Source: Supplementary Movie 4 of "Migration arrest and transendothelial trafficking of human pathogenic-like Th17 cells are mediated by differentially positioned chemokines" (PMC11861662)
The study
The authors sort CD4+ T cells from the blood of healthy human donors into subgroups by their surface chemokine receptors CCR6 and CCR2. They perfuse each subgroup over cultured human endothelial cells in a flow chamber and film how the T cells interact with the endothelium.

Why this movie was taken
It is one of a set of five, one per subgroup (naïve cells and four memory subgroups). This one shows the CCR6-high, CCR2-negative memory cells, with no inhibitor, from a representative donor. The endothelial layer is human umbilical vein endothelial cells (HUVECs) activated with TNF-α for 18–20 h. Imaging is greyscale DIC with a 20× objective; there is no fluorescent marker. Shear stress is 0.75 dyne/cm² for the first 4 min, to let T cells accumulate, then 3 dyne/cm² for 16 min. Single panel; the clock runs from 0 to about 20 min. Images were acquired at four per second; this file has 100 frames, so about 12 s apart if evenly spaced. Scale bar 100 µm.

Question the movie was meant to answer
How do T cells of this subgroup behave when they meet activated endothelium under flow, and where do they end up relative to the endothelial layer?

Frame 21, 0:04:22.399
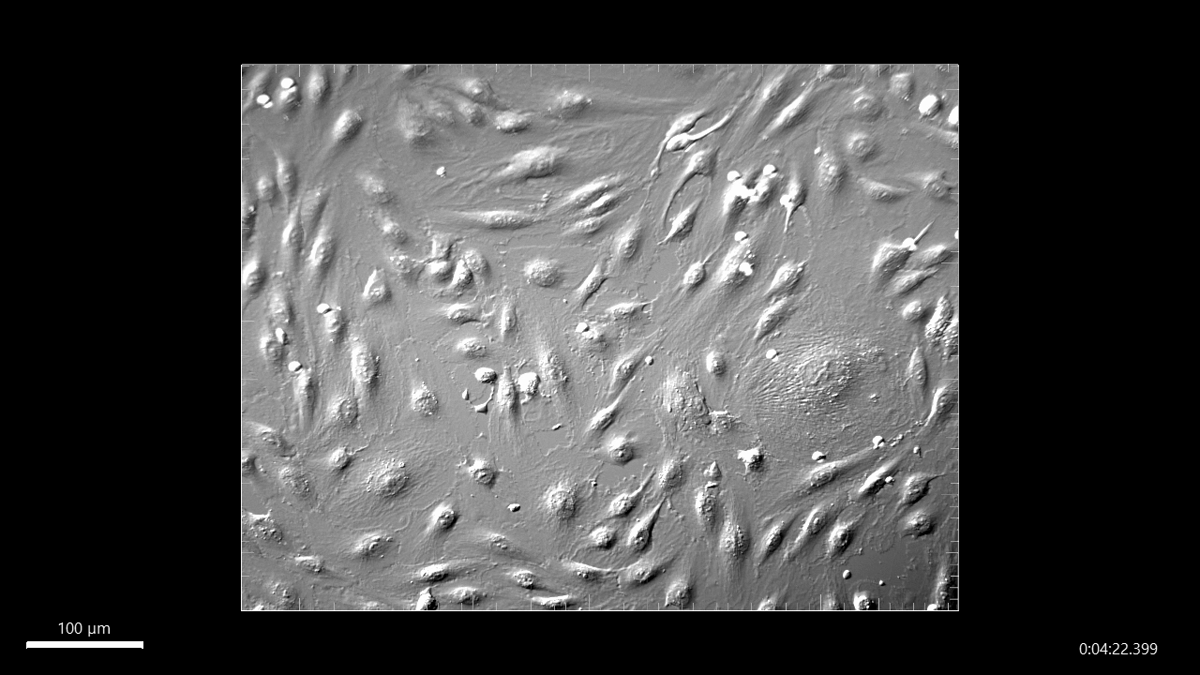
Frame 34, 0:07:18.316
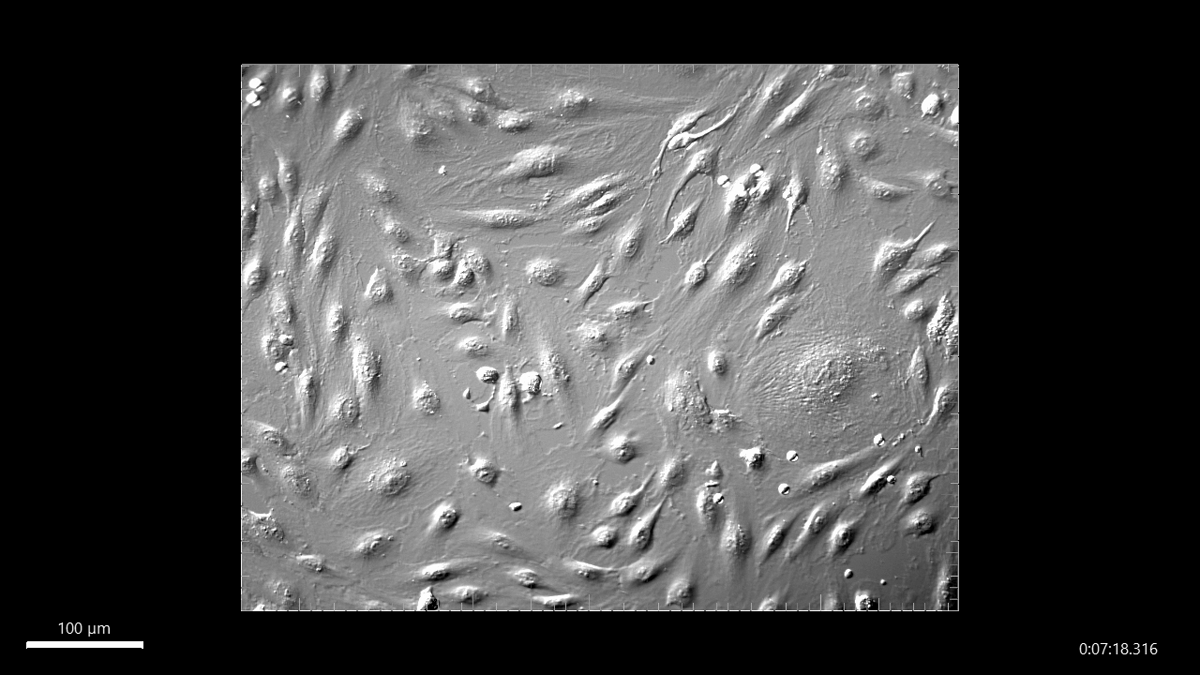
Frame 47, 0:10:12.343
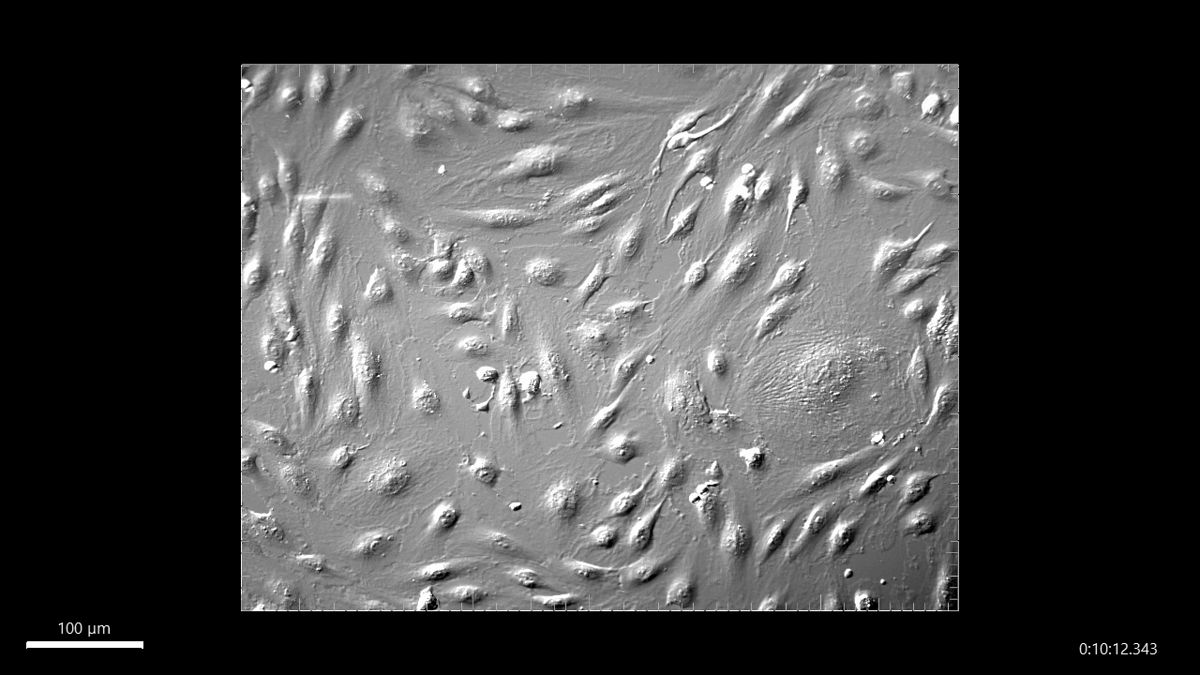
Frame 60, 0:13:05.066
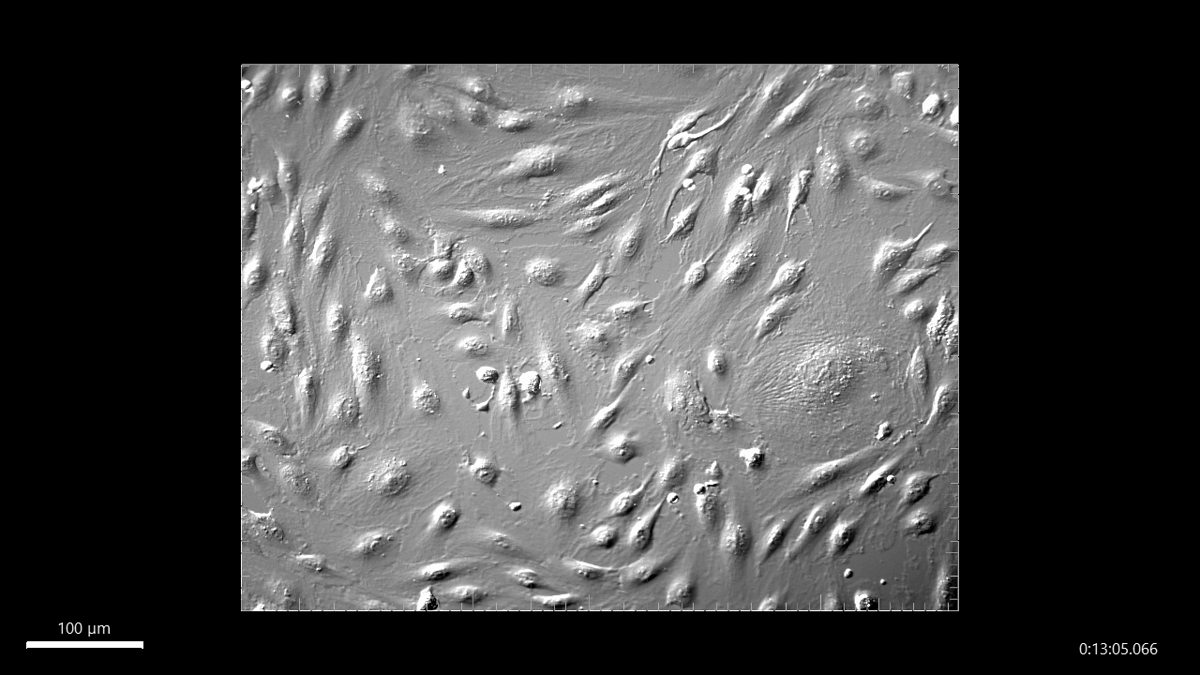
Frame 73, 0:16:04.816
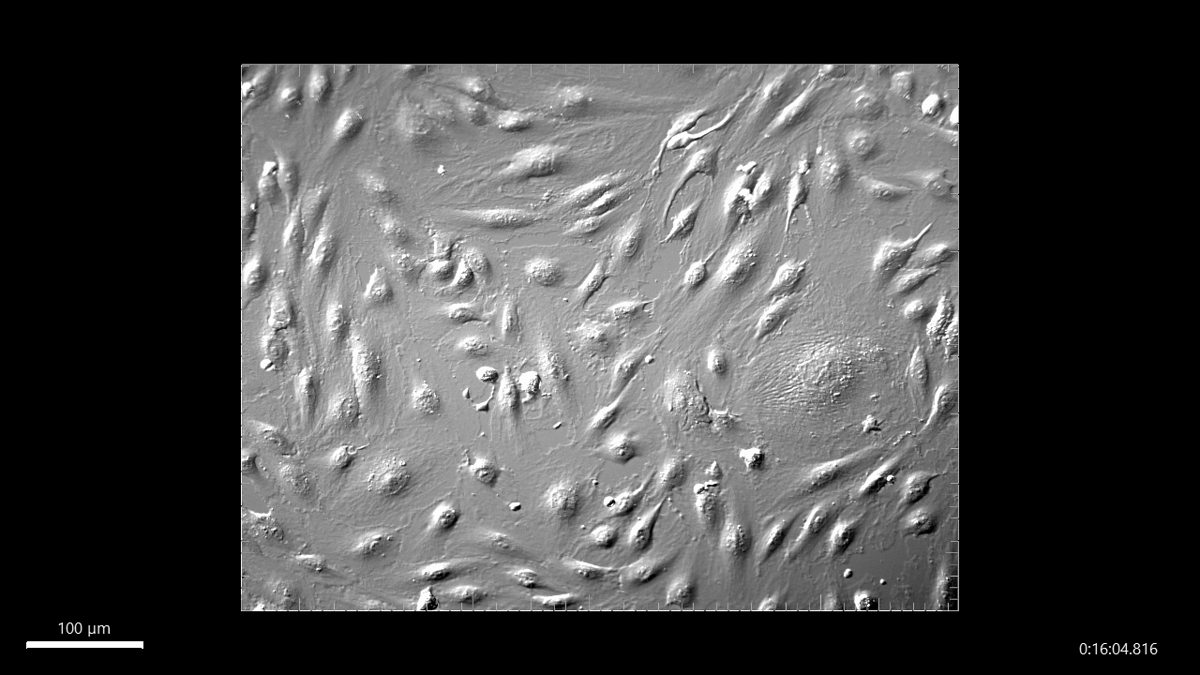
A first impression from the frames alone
Two T cells that start from the same slow creep take opposite fates: one stops and spreads, the other speeds up and detaches. Seen: after the shear rise both T cells are round and creep downstream a few micrometres per minute. The one on the granular HUVEC stops by about 8:36, sits still and round for about six minutes, then spreads from about 14:50. Its neighbour keeps creeping, slides in growing steps from about 12:30 and is gone by about 14:10. Inference: complete stopping under load, rather than initial arrest, may be the point that commits a T cell to spreading. If so, slow creep would mark a bond population that is still undecided. This could separate abortive from productive arrest better than a simple count of adherent cells.

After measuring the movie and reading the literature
Creeping T cells either stick or wash away
Two T cells creeping equally slowly over a layer of vessel-lining cells had different fates, one stopping for minutes and then spreading and the other sliding away, but three cells in two other films stopped without being seen to spread, so stopping alone does not settle a cell's fate.

The test that would settle the claim, a blind full-rate count of all bound cells corrected for time at risk, cannot be run on this file, and the partial test in other movies came out against it.

Seen. In Movie 4, after the shear rise, two round T cells creep downstream at matched pace, 4.2 (A) and 3.8 um/min (B). Drift and a swap of identity are excluded. A stops, stays put for about 5 min, changes shape at about 14:30, spreads and moves upstream. B slows, perhaps pausing up to 28 s, then slides over a thin endothelial process and is gone at 13:42. The first reader's sequence holds, with times off by up to a minute. Whether B lifted off or rolled on cannot be told at this frame rate.

Does stopping decide? Of seven creepers I could classify in Movie 4, the four that parked for more than a minute later deformed, one only in the last frames, and the three others did not spread in view. This is a small set, chosen after viewing, and partly circular: a cell must stay to spread. Two further cells deformed without creeping. Elsewhere the rule weakens. In Movie 28 one cell was nearly still for over two minutes, crept again and vanished unspread, though near a refocus; other cells there changed shape after stopping. In Movie 5 two cells stopped and stayed round to the end of the film. With pertussis toxin, the one remaining cell also crept, settled and changed shape, so that pattern is not clearly tied to chemokine signalling; one cell proves little.

Explanation. Ordinary variation in the step from rolling to firm arrest is enough. Parked cells in Movie 4 sat at endothelial edges or ridges, so local site may help; this was not measured. Any statement about bonds or integrins is inference.

Prior work. The source paper already divides rolling cells into those that detach and those that arrest for more than 10 s, and its flow-chamber figures plot only counts and ratios. Transient versus sustained stopping is known, nearest in PMC2824748; deceleration before arrest, failure of spreading after adhesion and upstream crawling on HUVEC are also known. What is left is a speed and a duration for a few cells of one subgroup in one film, a detail of a known process.

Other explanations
1. Local endothelial site decides or helps. For: A, D, G and I (4 of 4) parked at edges or ridges of HUVEC bodies and B left after crossing a raised process. Against: C slowed at the ridge where D parked and left; in Movie 5 one cell sat at a HUVEC edge without spreading. Untested: no surface height or local shear measured. About 35% as a contributing cause.
2. Stop is the commitment point (strict form). For: the Movie 4 split, 4 of 4 against 0 of 3. Against: 1 cell in Movie 28, 2 censored cells in Movie 5, survivorship bias. About 5%.
3. Swap or drift artefact. Against: consecutive-frame views and registration. Under 3%.
4. A blocked mechanically by the bulge or the T cells beneath it. For: it stopped above the cluster in the cleft. Against: it later spread and moved. About 20%, for A only.

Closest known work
Nearest: PMC2824748 (opened), modelling compared with in vivo data: without LFA-1 clustering, leukocytes stop for about 40 s and roll again. Same: a stop can be transient or sustained. Differs: simulated neutrophils, seconds rather than minutes.
PMC11861662 (opened): same assay, rolling cells detach or arrest; no individual creep-to-fate tracking.
PMC3392659 (opened): review of deceleration, arrest, then polarisation, mostly neutrophils.
PMC2217554 (opened): Syk-null leukocytes show impaired sustained adhesion and spreading, in mouse.
PMC6527389 (opened): human CD4+ T cells on TNF-activated HUVEC arrest, spread and crawl upstream, as A does; tracked from spreading on.
PMC3983478 (opened): no passage matched.
Left as new: only the creep speed and minutes-long round stop before spreading, in a few cells. Not found in the papers opened; the search was limited to open PubMed Central.

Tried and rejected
The first crop was the wrong place: the large granular HUVEC at lower right; the pair is in the upper right cluster. Automatic thresholded tracks break and merge. The static-reference test gave too low a threshold for I and J, so the earlier 'at least 5 min' stop for I is withdrawn; the fixed-box test replaces it. The scale-bar search failed in Movies 5 and 7, so no speeds in um are given there. Frames 91-100 span about 1.5 s and were not used as times. 
Needed but not possible here: full 4 frames/s tracks; a blind count of every bound cell with a survival analysis that corrects for time at risk; other donors; a surface or integrin reporter. No statistics were attempted.

